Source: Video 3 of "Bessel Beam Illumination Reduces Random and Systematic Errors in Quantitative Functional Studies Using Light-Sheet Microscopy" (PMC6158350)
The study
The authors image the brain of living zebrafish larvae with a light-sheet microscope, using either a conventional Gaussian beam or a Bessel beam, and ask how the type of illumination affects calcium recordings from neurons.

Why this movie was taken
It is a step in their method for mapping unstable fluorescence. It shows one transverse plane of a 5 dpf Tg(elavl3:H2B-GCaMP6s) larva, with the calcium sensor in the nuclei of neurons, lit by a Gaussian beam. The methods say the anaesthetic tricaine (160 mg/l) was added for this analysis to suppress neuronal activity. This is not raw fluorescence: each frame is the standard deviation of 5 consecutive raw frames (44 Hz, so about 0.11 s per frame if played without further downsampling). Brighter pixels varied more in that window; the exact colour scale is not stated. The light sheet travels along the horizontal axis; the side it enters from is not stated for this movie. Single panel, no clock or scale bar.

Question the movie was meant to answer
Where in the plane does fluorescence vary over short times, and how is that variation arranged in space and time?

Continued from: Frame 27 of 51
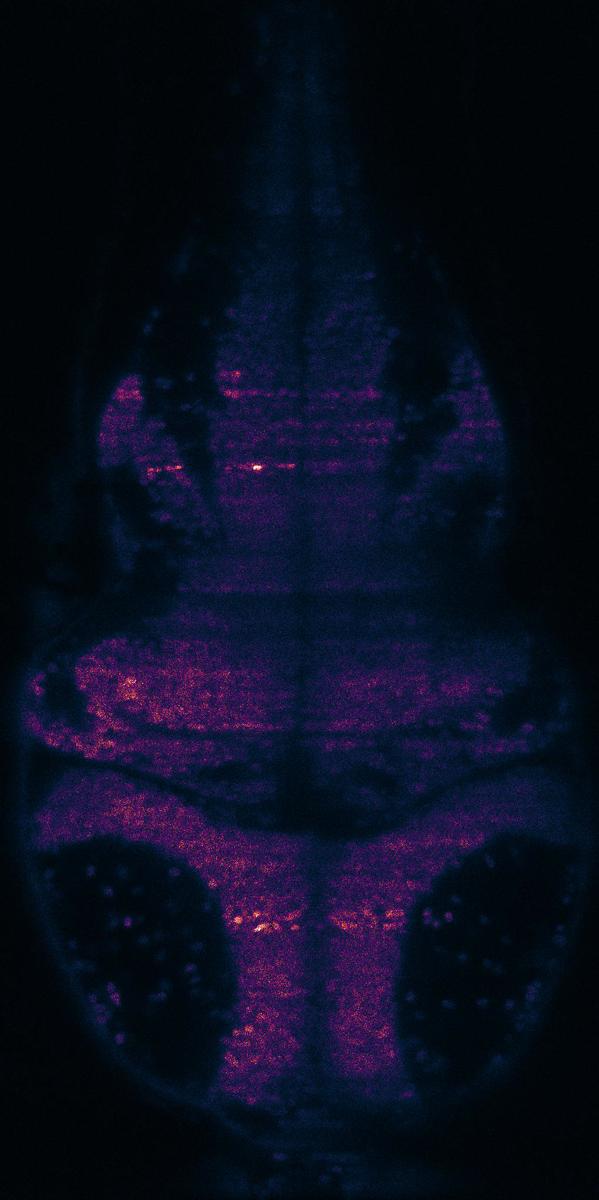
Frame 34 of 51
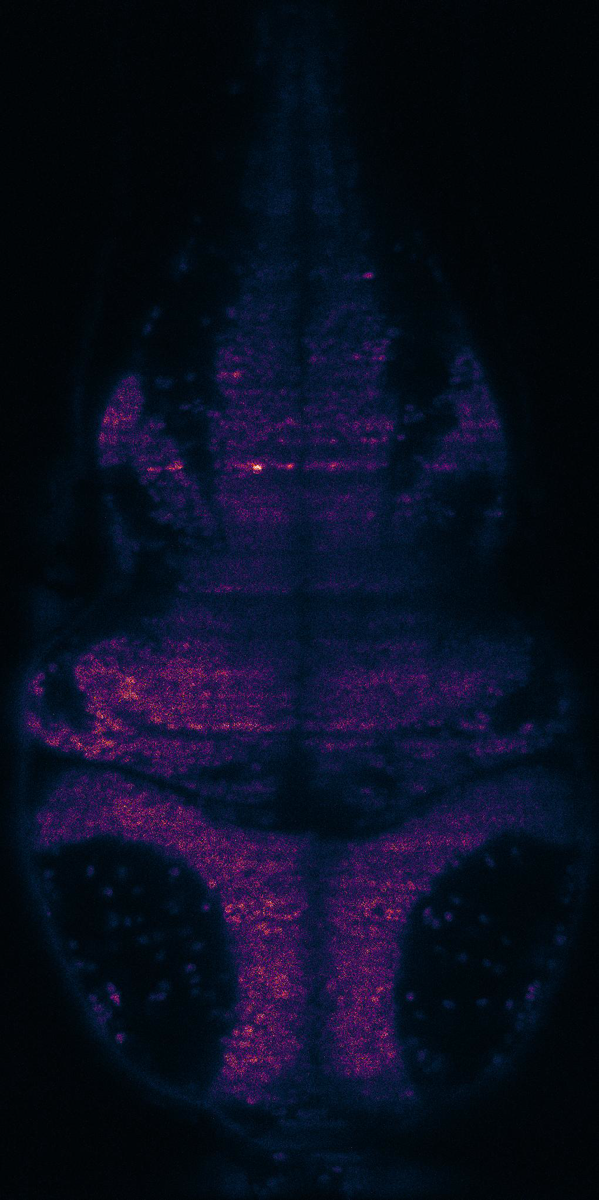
A scatterer probably sped up and then slowed almost to a standstill as it crossed the tecta's light path. The fourth band moved rostrally by about one nuclear diameter, then two to three as whole periventricular nuclei varied intensely in both hemispheres, with one neuropil nucleus flaring in line. It then advanced about one and a half, crept by less than one, weakened and vanished. The study's unprocessed recording of this plane shows that the strip of altered light was still there, creeping by less than half a nuclear diameter per window for about 0.3 s after the variation faded. That supports the idea that a slow or still shadow changes the light too little to register here. No string of dots marked this band at the margin, so its carrier was probably outside the imaged plane.

A faint band is now back near the fourth's starting level, about 0.8 s after it. The hindbrain nucleus and its row are strong too, but they have varied in many windows with no fixed relation to the tectum, so this coincidence is no evidence of a shared heartbeat rhythm.

Lateral cerebellar cells on one side also varied in brief parallel rows, weaker toward the midline, and a thin hindbrain row flickered rostral to the recurring nucleus, probably from separate scatterers.

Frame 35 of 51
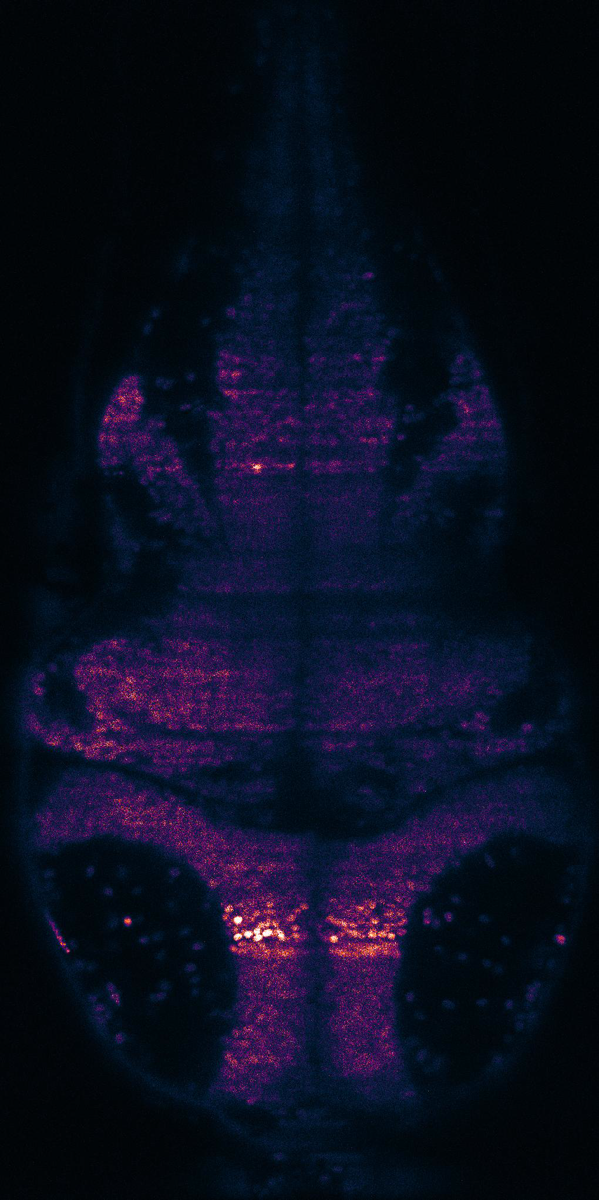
A scatterer has probably surged forward across the light path, throwing fast-changing illumination over both tecta. The faint band has intensified and its strongest row sits about two to three nuclear diameters further toward the head, with whole periventricular nuclei now varying and a more even, weaker band just rostral to them, perhaps a neighbouring fringe. A neuropil nucleus flares in line. A jump from near background within one window matches the fourth band's surge and again links strength to speed.

A string of dots has reappeared at the outer tectal margin, level with the band, on the side where tectal variation is stronger. Its length, roughly four nuclear diameters, is close to the band's advance, as expected if one blood cell in a marginal vessel was caught in successive raw exposures. This supports a carrier there and light entering from that side.

The hindbrain nucleus and its row vary nearly as strongly as before, although the tectum went from near background to intense. The two regions are therefore being disturbed independently.

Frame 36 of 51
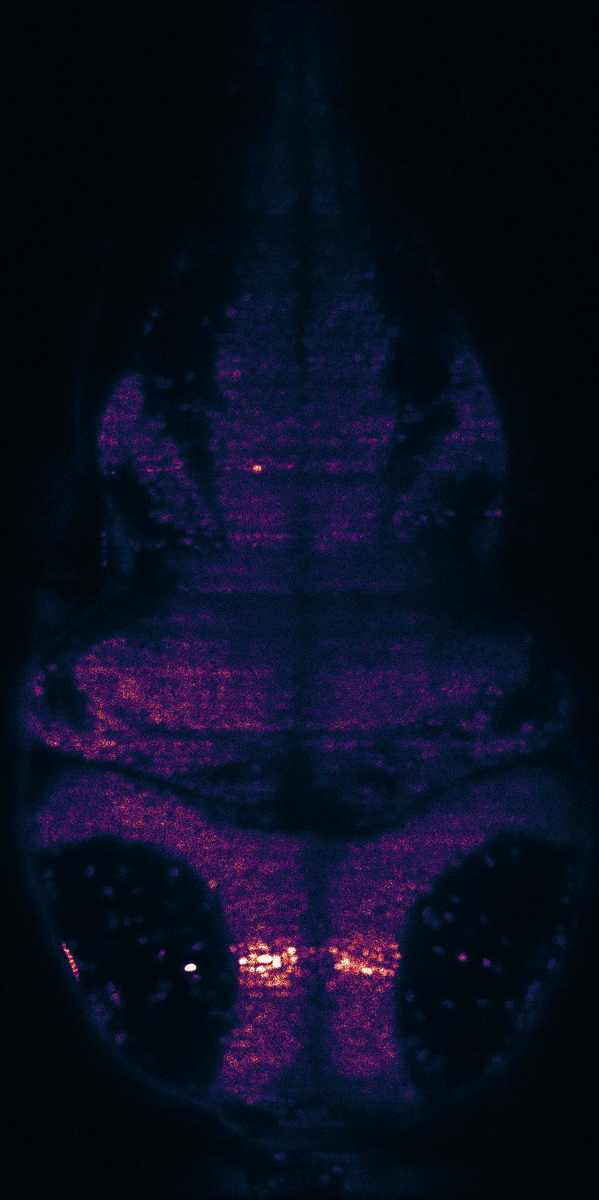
The scatterer probably kept moving fast, carrying its light disturbance toward the head without the slowing that followed the fourth band's surge. The strongest periventricular row advanced about another three nuclear diameters in both tecta. The nuclei that varied before are back near background, with several midline cells joining the new band. One neuropil nucleus, dim in the last window, now varies intensely as the shadow reaches it, while the one that flared before has calmed. Cells in line across the opposite neuropil vary only weakly.

The string of dots at the outer tectal margin moved with the band by about the same distance, starting roughly where the last string ended. Its length, again about four nuclear diameters, nearly matches the step. That is strong support for one object in a marginal vessel, probably a blood cell at perhaps 150 µm/s, though its identity remains inferred. The speed is below the average of 260 µm/s reported for midbrain flow in 3-day-old larvae (PMC3419171), which would suit a small vessel or slowed circulation.

The hindbrain nucleus still varies and its row, though weaker, still stands above background in both halves, as changing light would produce.

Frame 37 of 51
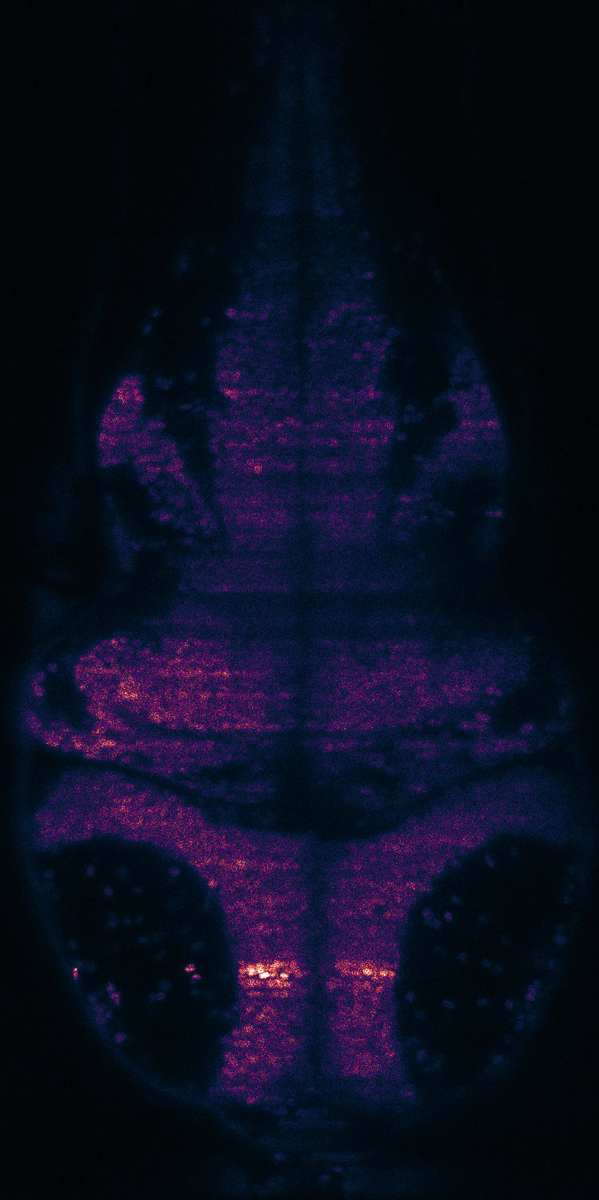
The scatterer has probably slowed sharply, so the slowing I said was absent at frame 36 came one window later. The strongest periventricular row advanced only about one and a half nuclear diameters, and the rostral edge of the band barely moved. The caudal rows and midline cells went quiet, leaving a narrower, weaker set of rows in both tecta. In the neuropil, the intensely varying nucleus has mostly calmed and its slightly more rostral neighbour now varies too.

At the outer tectal margin, the string of dots shortened with the band and overlaps the rostral end of the last string. That overlap need not mean recoil, because the object is itself about two nuclear diameters long. In the study's unprocessed recording of this plane it keeps creeping headward at less than half its previous speed and fades. Earlier objects faded close to this level too, so a vessel bending out of the light or the imaged plane fits best; a slower phase of pulsatile flow could add to it.

The recurring hindbrain nucleus has quietened while faint rows vary across both hindbrain halves, probably a separate light disturbance.

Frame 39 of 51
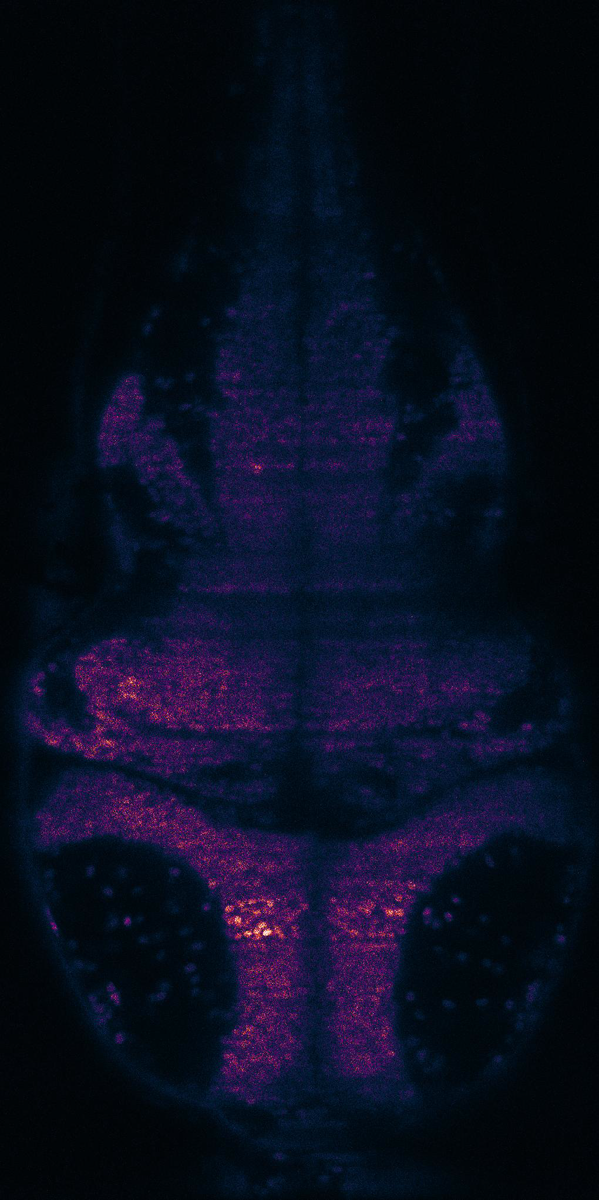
The slowing scatterer has probably left the light path, and a new one is entering behind it. The strong periventricular band disappeared within one window, as did its string of dots at the outer tectal margin. At the same time, nuclei roughly four to seven diameters further caudally began varying weakly in both tecta. The cells in between stayed quiet, which favours a fresh arrival over the old object coming back.

The new band then strengthened mainly at its rostral side with little overall advance, while a short string of dots appeared level with it at the margin. It covers several rows of separate nuclei, perhaps because its scatterer casts a wider shadow. It arrived only about 0.4 s after the last faint onset, against 0.8 s before, so arrivals do not simply follow a heartbeat.

The recurring hindbrain nucleus dimmed and then revived slightly, and its row did the same more weakly, which is what a bright nucleus sharing its row's changing light would show.

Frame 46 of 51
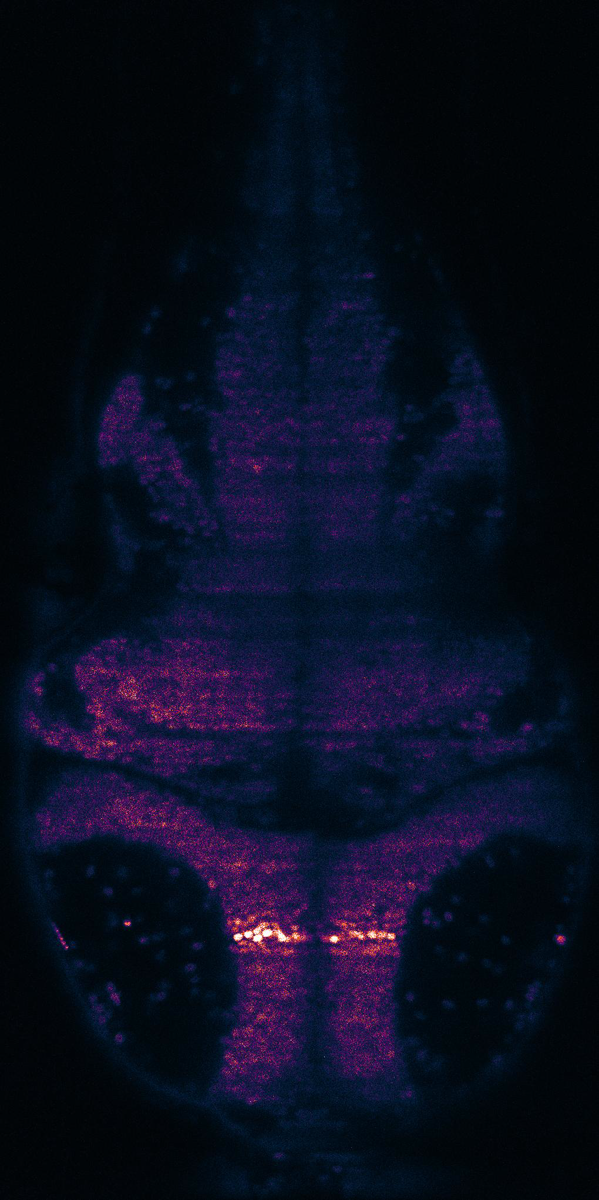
Another scatterer has probably crossed the light path, and a successor has now surged in behind it. The earlier band moved rostrally through both tecta, most slowly near its end, and faded to near background. Its dots at the outer tectal margin advanced with it, and one neuropil nucleus flared as the rows reached its level. A faint band then appeared caudally, strengthened, and advanced about two nuclear diameters.

It now drives whole periventricular nuclei in both tecta, close to the midline. Some are the same cells that varied at frame 39. A faint string of dots lies level with the band at one tectal margin and a single spot at the other, as expected if light is disturbed on entry and carries the change across the brain. Repeated starts near one level suggest a vessel entering the sheet there, while uneven intervals still argue against one arrival per heartbeat.

The recurring hindbrain nucleus flared twice, first with its row and lateral cells, again favouring changing light without excluding firing.

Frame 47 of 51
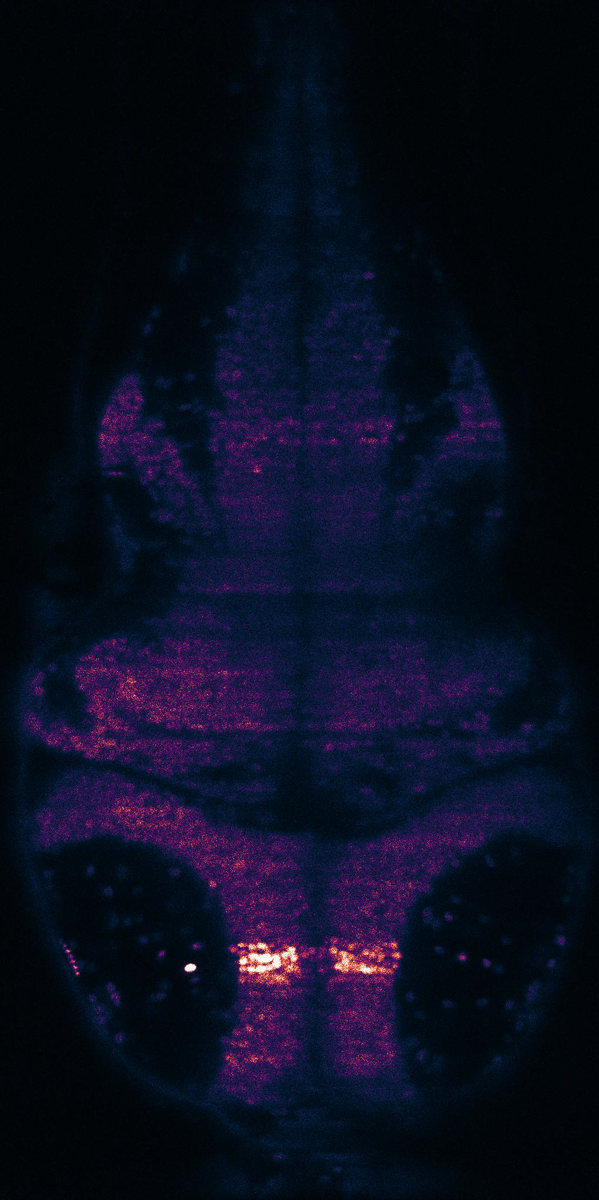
The scatterer has probably kept up its surge, sweeping its light disturbance about two and a half to three nuclear diameters further toward the head. The periventricular nuclei that varied most strongly are almost back to background, while several rows of whole nuclei ahead of them now vary in both tecta, joined weakly by midline cells. One neuropil nucleus has flared from near background as the band reached its level, and cells in line across the opposite neuropil vary more modestly.

At the outer tectal margin, the string of dots continues from where the last one ended, and it advanced by about the same distance as the band. This agrees with one small object moving steadily, probably a blood cell at roughly 130 µm/s. The dots are not simply one per raw exposure: the study's unprocessed recording shows a streak about two nuclear diameters long, holding two or three bright points, in each exposure. That length would suit a blood cell, though focused light could also break into points.

In the hindbrain, a row caudal to the recurring nucleus now varies across both halves and out to lateral cells, probably a separate scatterer. The recurring nucleus itself varies little differently.

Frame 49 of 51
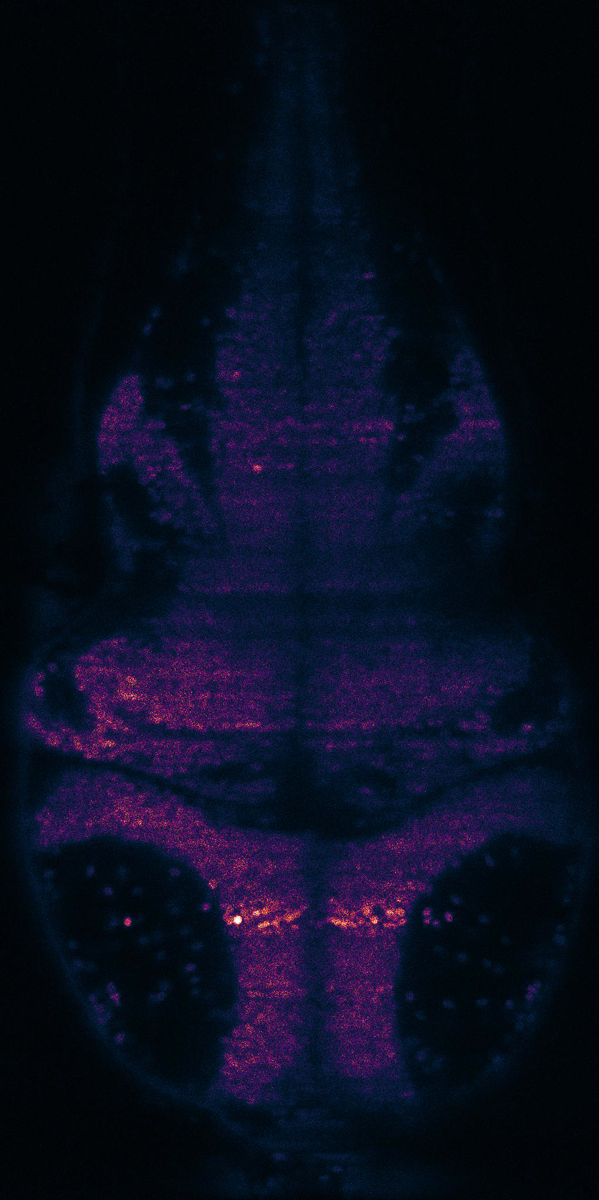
The first scatterer has probably slowed and dropped out, while another has begun disturbing the light behind it. The old band advanced only about one to one and a half nuclear diameters, and its string of dots at the tectal margin shortened to a faint trace, as expected from a slowing blood cell. Before it faded, faint variation had already begun several nuclear diameters caudally. That overlap favours a second object over recoil of the first.

The new band now crosses both tecta about five to six nuclear diameters caudal to the old one, with one intense nucleus at the lateral edge of the periventricular layer. In line with it, one neuropil nucleus and a cluster in the opposite neuropil vary, while the earlier flaring nucleus is calm. Thin rows farther rostrally may be the first scatterer's last trace. No dots mark this band at the margin, so its carrier may lie outside the imaged plane.

The recurring hindbrain nucleus strengthened slightly and its own row rose with it, while the row caudal to it weakened; this again favours changing light over firing.

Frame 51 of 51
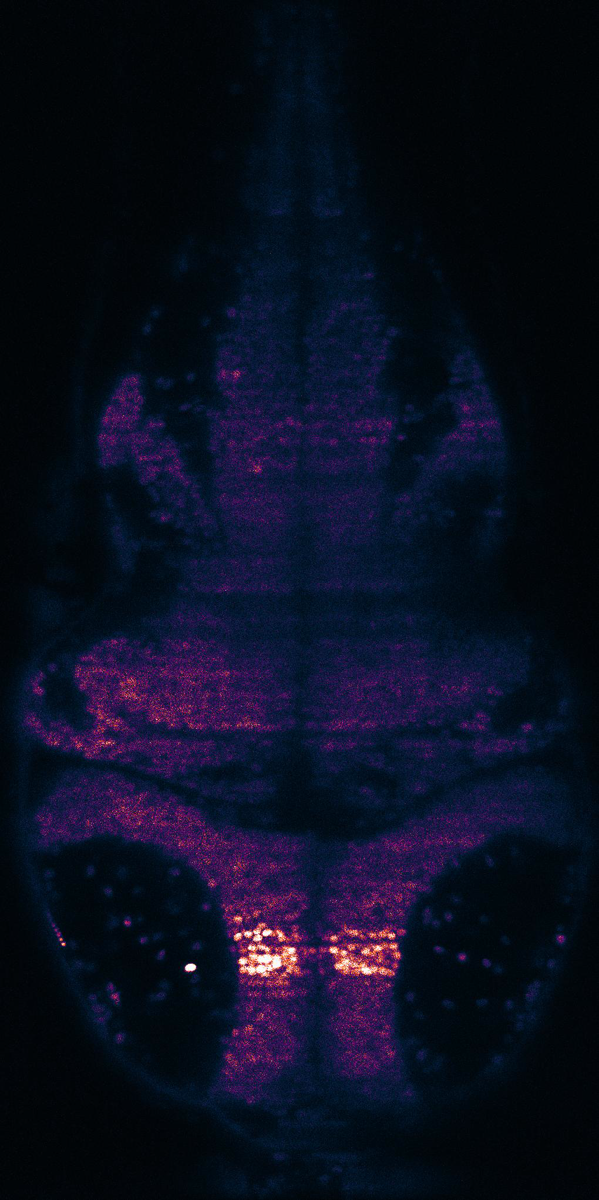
The new disturbance has surged forward, and yet another now follows close behind it through both tecta. The leading band advanced about two nuclear diameters toward the head, then two to three, and whole periventricular nuclei vary intensely, more strongly on the presumed entry side. One neuropil nucleus flared from near background as the band reached its level. Rows two to four nuclear diameters caudal to it still vary strongly, which widens the band more than a single pass would.

A string of dots has appeared at the outer tectal margin, faint in the last window and now brighter, level with those caudal rows instead of the leading one. In the study's unprocessed recording it belongs to a second object trailing the first, and the leading disturbance still has no dots of its own. My frame 49 suggestion that its carrier lies outside the imaged plane therefore stands.

In the hindbrain, the recurring nucleus flashed with a thin row reaching lateral cells, then all calmed within one window, again favouring changing light over firing.

Across the movie, the strongest variation follows straight lines across unrelated cells and, in the tecta, repeatedly sweeps headward. Passing blood cells remain the best explanation, though still inferred.

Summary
Neurons in this larva carry H2B-GCaMP6s in their nuclei, so a nucleus can vary because its calcium changes or because the light reaching it changes. At about 0.11 s per frame, the movie lasts roughly 5.8 s. Most cells vary only at a grainy background level, probably mainly photon noise. Against this, narrow bands of periventricular nuclei in both tecta vary strongly, in line with neuropil nuclei, and sweep toward the head (frames 1–4, 0–0.3 s). After a quiet spell, a faint, wide variation crosses quickly (frames 11–12), then further sweeps follow one another from about frame 13 (1.4 s), with another lull before frame 27 (3.0 s). Surges and slowdowns alternate at frames 34–37 (3.8–4.1 s) and 46–51 (5.1–5.7 s); at the end two disturbances cross together. The neurons stay fixed, and different sweeps pick out some of the same nuclei, as in frames 14 and 51. Strings of dots moving along the outer tectal margin with most bands suggest that small objects, probably blood cells, disturb the light on entry. Other bands (frames 20, 29, 49) have no dots, so their carriers probably lie outside the imaged plane. Thin hindbrain rows vary independently and recur at fixed levels.

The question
The movie answers the "where and when" clearly. The strongest short-term variation lies in straight bands along the light path, mainly mid-tectum, crossing both hemispheres and the scattered neuropil cells (frames 1, 14, 37, 51). Bands last several windows, move headward at uneven speed, weaken as they slow, start and fade near the same levels, and recur irregularly with quiet gaps. Hindbrain rows are thinner and do not travel (frames 3, 27), and brief rows also crossed the lateral cerebellum (frame 31). The cause is answered only partly. Geometry and motion argue strongly for fluctuating illumination over spiking. Tricaine alone would not exclude spiking, since at a similar dose it had only mild effects on the midbrain and hindbrain in this line (PMC11458748). The marginal dots (frames 36, 47) support moving scatterers, and other work attributes similar wobbling stripes in zebrafish brain to probable blood flow (PMC6376877), but blood cells are not identified here. No Bessel beam is shown in this movie; in the study's companion Bessel recording the tectal bands are much weaker.

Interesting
First, the presumed blood cells change speed, from roughly 130–150 µm/s (frames 36 and 47, assuming 5 µm nuclei) to less than half that (frame 37). Two of them slowed together at frame 16, which suggests a shared change in flow. Most fade near one level, which suggests a vessel leaving the light or the imaged plane. I am fairly confident of the uneven motion, but no regular heartbeat rhythm is demonstrated. Imaging labelled red cells and vessels while recording the heart, at several tricaine doses, would test it.

Second, one hindbrain nucleus varies repeatedly, and its row rises and falls with it across the midline and out to lateral cells (frames 15, 27, 50), while tissue off the row does not. It is brighter than its neighbours, so it probably exaggerates shared changes in light; I now favour light with high confidence. A row that flickers without travelling could mean blood cells crossing the sheet at a fixed point. A calcium-insensitive nuclear marker would confirm the first idea, and imaging vessels the second.

Third, left and right tectal nuclei vary together within a band, so shared illumination could mimic bilateral synchrony or a travelling wave. I am confident of the co-variation, less of its effect on longer recordings. Correlating nuclei along and across the light path, then rotating the larva, would test it.

